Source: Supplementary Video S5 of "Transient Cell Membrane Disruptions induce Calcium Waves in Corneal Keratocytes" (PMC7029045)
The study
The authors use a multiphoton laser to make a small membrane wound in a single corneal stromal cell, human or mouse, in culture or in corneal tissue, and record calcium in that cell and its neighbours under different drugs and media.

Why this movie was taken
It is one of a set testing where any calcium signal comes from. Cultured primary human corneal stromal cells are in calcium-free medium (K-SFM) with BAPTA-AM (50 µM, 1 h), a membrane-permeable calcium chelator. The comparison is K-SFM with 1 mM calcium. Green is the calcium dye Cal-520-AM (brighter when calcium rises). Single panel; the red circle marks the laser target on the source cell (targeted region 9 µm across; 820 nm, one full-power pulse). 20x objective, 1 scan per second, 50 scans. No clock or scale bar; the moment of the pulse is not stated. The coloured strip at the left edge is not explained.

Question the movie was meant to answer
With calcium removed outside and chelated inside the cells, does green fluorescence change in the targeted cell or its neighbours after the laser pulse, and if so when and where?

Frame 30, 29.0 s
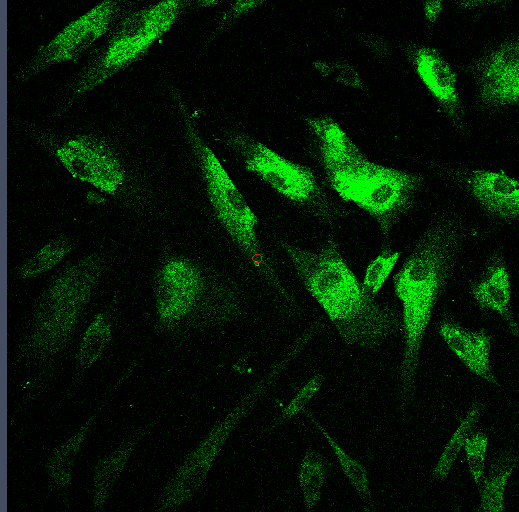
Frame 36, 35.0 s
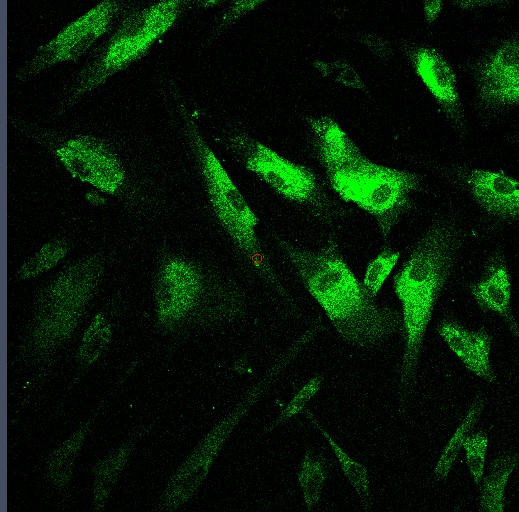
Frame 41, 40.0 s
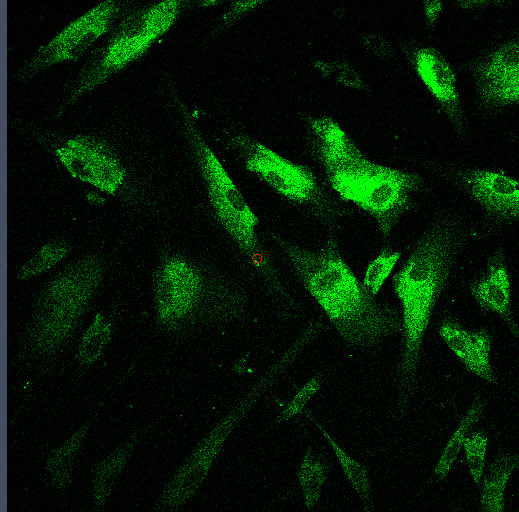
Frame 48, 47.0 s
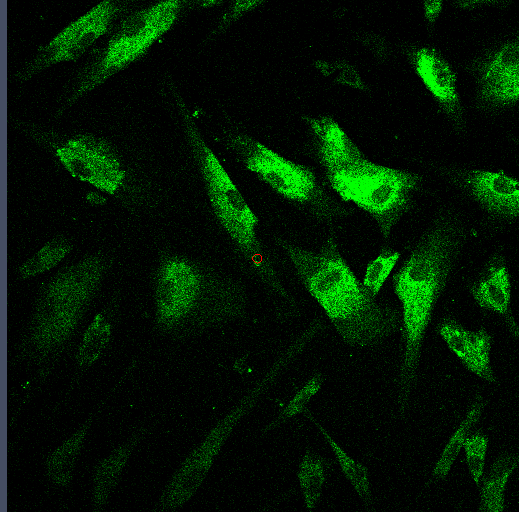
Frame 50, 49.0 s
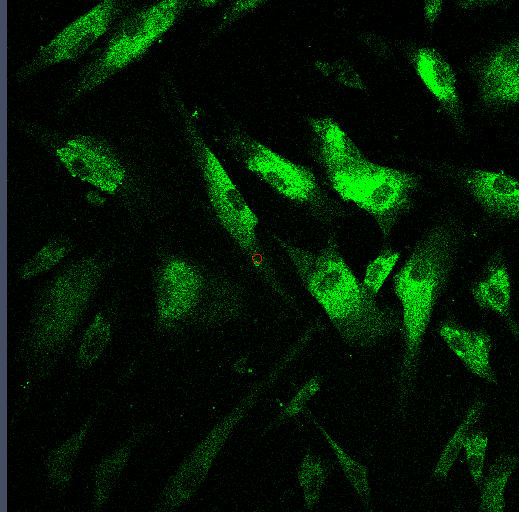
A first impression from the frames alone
The wounded cell's nucleus slowly loses Cal-520 signal while its perinuclear cytoplasm holds steady. Seen: the nucleus becomes a progressively darker oval, reaching nearly 20% below its starting level by my earlier measurements, while the surrounding cytoplasm is unchanged and ten other nuclei stay within about 5%. This change is specific to the wounded cell in a condition expected to show nothing. Known: free dye passes nuclear pores, and ester-loaded indicators can become trapped in organelles. Inference: the nucleus, which contains few organelles, probably reports the soluble dye pool, so its dimming would reveal dye escaping through an open or slowly resealing tear even when the calcium signal is blocked. Alternatives are a fall in free nuclear calcium, nuclear swelling that dilutes the dye, or a local height change. The mouse BAPTA companion movie also shows nuclear darkening, which makes chance less likely.

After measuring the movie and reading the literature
Wounded cell's nucleus dims, likely leaking calcium dye
In five of five movies of a laser-torn corneal cell without outside calcium, the torn cell's nucleus or cell body ends dimmer than before the wound, most likely because soluble calcium dye leaks out, although no dye that ignores calcium was used to prove it.

No calcium-insensitive dye, impermeant dye or sham pulse was recorded, so dye loss here is an inference; what is seen is a loss of Cal-520 signal.

A laser tear in a human corneal cell with calcium removed outside and chelated inside was expected to change nothing. The torn cell nevertheless changes. Its nucleus drifts down to 0.825 of its early level, while none of 14 other nuclei does (0.959-1.091). Cytoplasm around the nucleus is flat. Nuclear area grows about 1%, drift is negligible and the nucleus is almost unclipped. The fall begins gradually around frame 14.

The nucleus is not alone. The thin tail beyond the wound, the strip beside the wound and the thin lamella lose 17-25%. The cell's dimmest pixels lose about 12%, its brightest none. Nucleus, tail and lamella hold few organelles (established knowledge), so the pattern fits loss of soluble dye with organelle-trapped dye left behind (inference).

In the four other calcium-free movies the target nucleus or central soma ends at 0.46, 0.37, 0.22 and 0.27 of its pre-pulse value, making five of five. In S10 (mouse, BAPTA) the nucleus becomes a black hole in cytoplasm that does not dim. In S2-S4 the cell first brightens, then empties, leaving granular residue. With 1 mM calcium, in the single movie opened, the soma returns to 1.00, as resealing would predict.

Some measurements cut the other way. With calcium, some spots near the wound also end below their start, and in the paper's Fig. 1a the process beyond the wound fades while the soma does not. A haze around the target after the pulse could be escaping dye, but it occurs with calcium too and may be out-of-focus light; S5 shows none. S10's nucleus first rises briefly, so calcium still influences the signal. A fall in free calcium with dye retained, or a height change of the wounded cell, could account for S5 alone, though hardly for the deep losses elsewhere. The role of calcium in closing the tear rests on one comparison cell.

The paper measured only neighbours; Figs 1, 2, 3 and 7, the legends and the text I read do not report this loss. The principle is known: wounded Dictyostelium leak loaded dye and fail to repair without calcium, and calcium-dye leakage is suspected after electroporation. What is left as new is the compartment pattern in keratocytes and a warning about reading source-cell calcium traces in calcium-free medium.

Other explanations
(a) Free calcium falls, dye retained: about 12%. Not excluded, strongest for S5 alone where loss is 18%. Against: falls to 0.22-0.46 in S2-S4 without BAPTA; S1 soma back at baseline. (b) Local height or focus change of the wounded cell: about 5%. Field brightness drifts slightly across S5, but 0 of 14 other nuclei fall as far; a local change of the wounded cell itself is not excluded. Cannot easily give S10's 0.27. (c) Nuclear swelling: under 2%; area +1% in S5, 348 to 243 px in S10. (d) Bleaching or noise: under 1%; other nuclei flat. (e) Loss into neighbours through gap junctions: not tested, judged unlikely. (f) Bleaching by the pulse itself: unlikely, since the nucleus holds for about 13 s before falling.

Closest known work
Nearest, opened in passages: PMC4197445. Wounded Dictyostelium leak preloaded CytoRed for about 3.5 s and 82% fail to repair without external calcium. Same: loaded-dye loss and calcium need. Different: amoeba, cutting, calcium-insensitive dye, no nuclear versus organelle split in the passages read. PMC7247012 (opened, passages): suspects Calbryte leakage from badly electroporated cells; same caveat, not resolved by compartment. PMC11023258 (opened, passages): same group, corneal epithelium, same laser and dye; no source-cell dye loss in passages found. PMC6594621 (opened, passages): laser injury followed by FM1-43 entry. PMC6974724 (opened): no match. PMC5964096 (abstract only): pores stay open without external calcium. Left as new: compartment pattern of the loss (nucleus and thin parts, not organelle-rich cytoplasm) in wounded keratocytes.

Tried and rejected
Swelling, drift, bleaching, clipping. 'Only the nucleus dims': rejected. 'Ten others within 5%': narrowed, 14 controls span 0.959-1.091. Dye cloud as proof of exit: haze appears in S1-S4 but also with calcium, and not in S5, so it does not discriminate. 'No loss at all with calcium': narrowed to the soma. One S1 region in a check (5815 px, ratio 1.74) merged with responding neighbours and was not used. Sharp onset timing: rejected. No paper found using nuclear dye loss as a wound readout, but searches cover titles and abstracts only.

